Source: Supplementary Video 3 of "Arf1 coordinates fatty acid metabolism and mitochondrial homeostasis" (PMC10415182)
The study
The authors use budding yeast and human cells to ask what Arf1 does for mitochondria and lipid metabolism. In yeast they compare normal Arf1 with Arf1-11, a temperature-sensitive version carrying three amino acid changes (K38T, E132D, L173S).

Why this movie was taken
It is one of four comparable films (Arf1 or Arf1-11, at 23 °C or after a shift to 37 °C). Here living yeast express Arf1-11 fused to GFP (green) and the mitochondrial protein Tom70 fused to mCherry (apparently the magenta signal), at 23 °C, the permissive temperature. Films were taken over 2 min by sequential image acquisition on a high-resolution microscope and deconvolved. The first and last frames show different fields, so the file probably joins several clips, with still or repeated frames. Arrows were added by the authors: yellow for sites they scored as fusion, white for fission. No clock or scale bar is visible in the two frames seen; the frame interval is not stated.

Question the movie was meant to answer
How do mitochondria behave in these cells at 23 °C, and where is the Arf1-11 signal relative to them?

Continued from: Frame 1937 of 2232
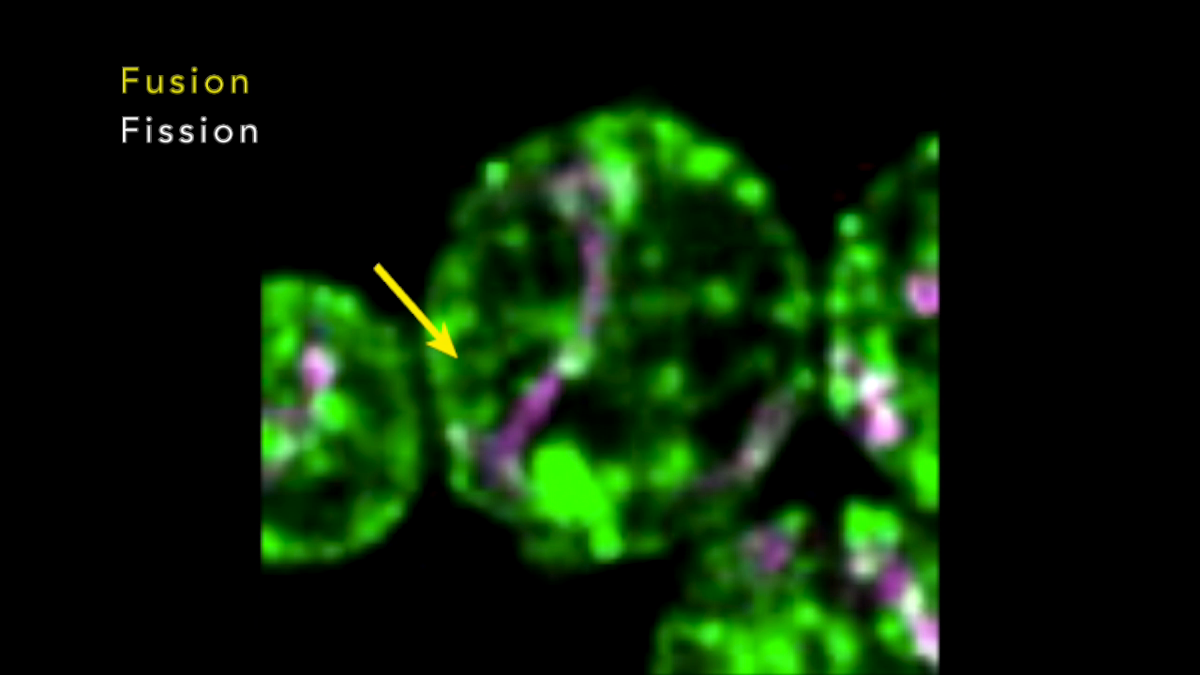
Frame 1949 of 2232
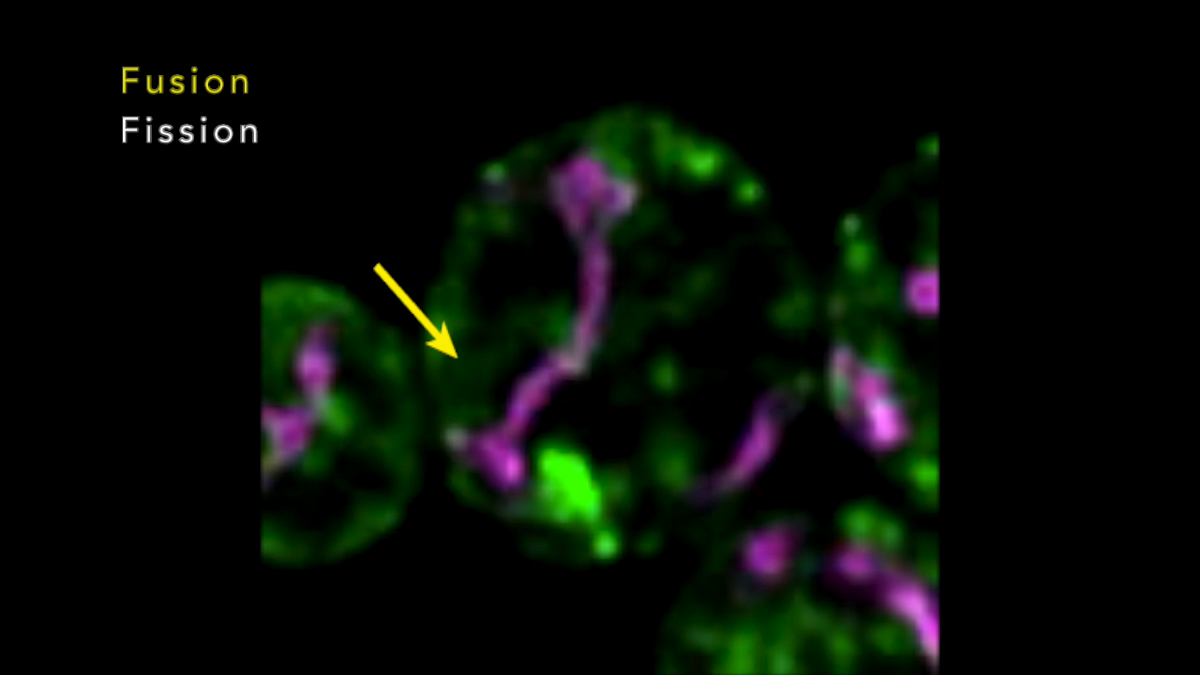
The mitochondria have not yet fused at the scored site. The kinked tubule still runs whole from the upper cortical knob to the lower mass, and no Tom70-marked branch occupies the cortex between them. The lower mass does reach toward that cortex, ending beside the small Arf1-11 spot. This is a plausible starting point for the side branch, but extension has not begun in this view.

Arf1-11 dims in every cell together while Tom70 stays nearly constant, repeating the switch seen when the division was first shown. That fits a replay and argues against Arf1-11 leaving membranes, since coordinated release across separate cells is unlikely. Overlap also falls on the neighbours' mitochondria, so the amount of colocalisation read here depends partly on brightness scaling.

The Arf1-11 band I described from kink to cortex is now barely detectable, so it is weak evidence for a pre-marked junction. The spot beside the lower end and faint signal at the kink persist, making them better candidates to follow.

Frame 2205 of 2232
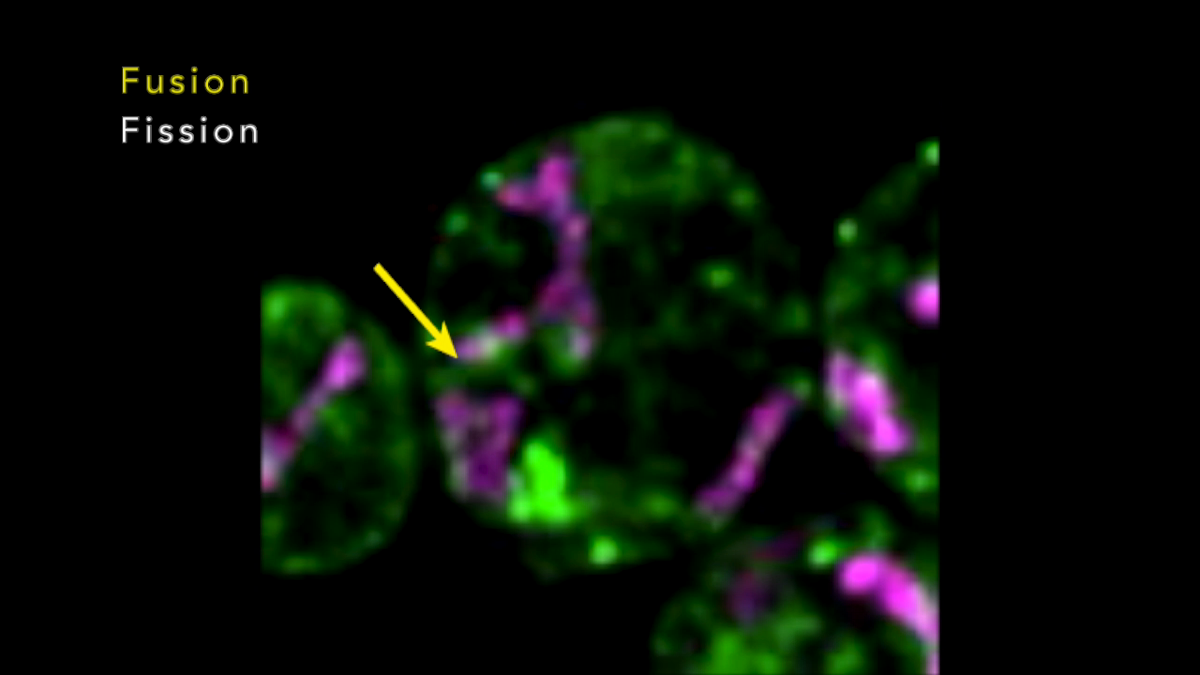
The mitochondrion swaps one connection for another. The original tubule straightens and thins; while it is parting, the lower mass pushes a finger up the cortex from where the small Arf1-11 spot sat, and the upper arm sends a side branch down toward it. By the next view a continuous Tom70-marked branch joins mass to upper arm, and the cut is wide open. Both sides growing toward the join favours extension followed by Fzo1-dependent fusion over a branch simply drifting into focus. Division and fusion are completed within about one view of each other, which could be coupling through tension or membrane supply, or chance.

The new link holds for about five views, roughly half a minute if twenty views span two minutes, then thins next to the mass and a gap opens. These are the views already shown with the fission arrow, so they are not independent evidence, and a second Dnm1-type division or a focal shift remains possible for the break.

Arf1-11 is weak on the growing finger, overlaps the cut tip, and is strongest on the branch segment after the link breaks. It accompanies this remodelling mitochondrion without singling out fusion or fission.

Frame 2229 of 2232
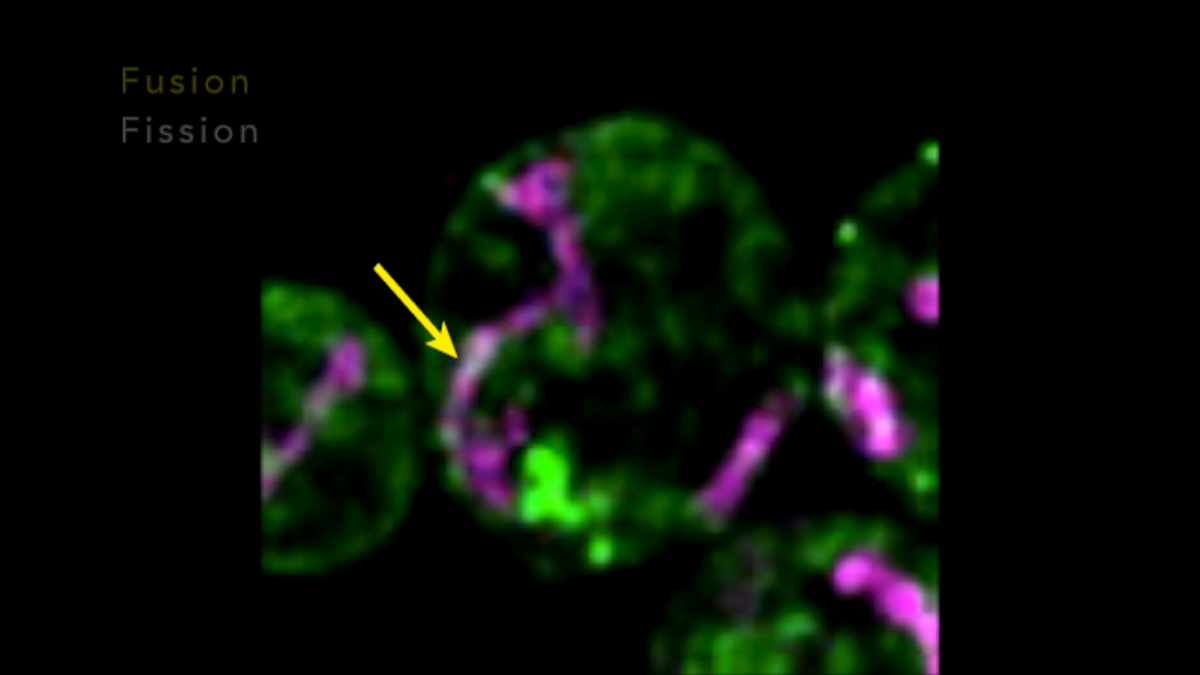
The cortical branch reconnects the upper arm to the lower mass, so the break seen one view earlier was transient, which weakens the case for a lasting second division. Tom70 again runs unbroken along the cortex, and the mass is slimmer below the join. The mass may have fed membrane into the branch before Fzo1-dependent re-fusion, but a tubule returning to focus would look the same. Only one new view shows the link, then held to the film's end, so its durability is untested. It matches the earlier rejoining and is probably the same replayed moment.

The scored cut stays open, with a free-tipped upper arm facing a short spur on the mass. Arf1-11 overlaps the branch most strongly near the fusion arrow, but it did so on the broken segment too, and it now lies mainly beside the cut tip. At 23 °C, then, mitochondria in Arf1-11 cells appear able both to fuse and divide, with Arf1-11 often on or beside them. Whether it contributes requires the wild-type and 37 °C films.

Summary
In yeast, Fzo1 and Mgm1 fuse mitochondria and Dnm1 cuts them, so the balance between these sets the network's shape. None of the three is labelled here; Tom70 reports only the outer membrane. The film holds three recordings of different cells, each with twenty distinct views shown twice under different arrows, so events at different frame numbers can be the same moment. In the first (261–560, replayed 561–853), a dense mass extended to a separate lower tubule and joined it, strengthening over the last three views; a second scored junction was weak early but never fell to background. In the second (949–1248, replayed 1249–1544), a cortical mitochondrion thinned, partly reclosed, then parted, while an interior tubule's tip touched the cortical arc and later stood apart. In the third (1637–1936, replayed 1937–2229), a tubule spanning a cell was cut by frame 1817 and stayed open, while outgrowths from the lower mass and upper arm met along the cortex. That link was interrupted for one view and then continuous again, so one connection replaced another. If twenty views span the stated two minutes, each is about 6 s.

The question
Partly answered. At 23 °C, mitochondria in Arf1-11 cells are mainly tubular and appear to both fuse (lower bridge, 517–545; cortical branch, 1801–1817) and divide (1193–1233; 1773–1817). Arf1-11 forms puncta and patches, probably Golgi or endosomal, over a diffuse pool, with a cell-peripheral rim in the second recording. It lies beside or overlapping mitochondria at several sites: under the upper junction (853), at the kink near the future cut (1637, 1653), at the cut tip and on the cortical branch (2229). Yet averaged over the main cell in each recording, Arf1-11 signal on mitochondria is about the same as, or lower than, under the same outline shifted elsewhere in the cell (ratios about 1.0, 0.95 and 0.8), so the association is local, not a general coating. No bright punctum marked the lower bridge or the second recording's cut. In the wild-type Arf1 film at 23 °C the authors also score both fusion and fission, with Arf1 puncta at or near some sites, so behaviour here is qualitatively similar. Three selected cells give no rates, and focal shifts and a field-wide brightness change in the third recording limit claims about contact.

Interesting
First, breaking and joining came close together twice: cut and cortical join were completed in the same view of the third recording, and in the second the tip met the arc as the waist first opened, though that contact stayed faint. Tension or membrane supply might couple them, or it may be chance. Confidence in the timing is moderate, in coupling low. Volumetric imaging of many cells, with and without Dnm1 or Fzo1, would test it.

Second, links weakened and returned (upper junction, frames 561–853; cortical waist, 1057–1237; cortical branch, 1893–1921). This could be reversible tethering or constriction, but focal drift is a strong alternative; confidence is low to moderate. In wild-type yeast, constrictions marked by ER-mitochondria tethers resolve into two tips within 15–60 s [PMC3654481]. Fast volumetric imaging with a photoactivatable matrix marker would show when contents mix.

Third, a large Arf1-11 accumulation stayed beside the lower mitochondrial mass throughout the third recording, and a neighbour in the first held a similar one. It could be clustered Golgi, endosome, lipid-droplet-associated protein or aggregated mutant protein. Its persistence is fairly certain, its identity unknown. Sec7, lipid-droplet and Hsp104 markers, compared with wild-type Arf1-GFP, would distinguish these.

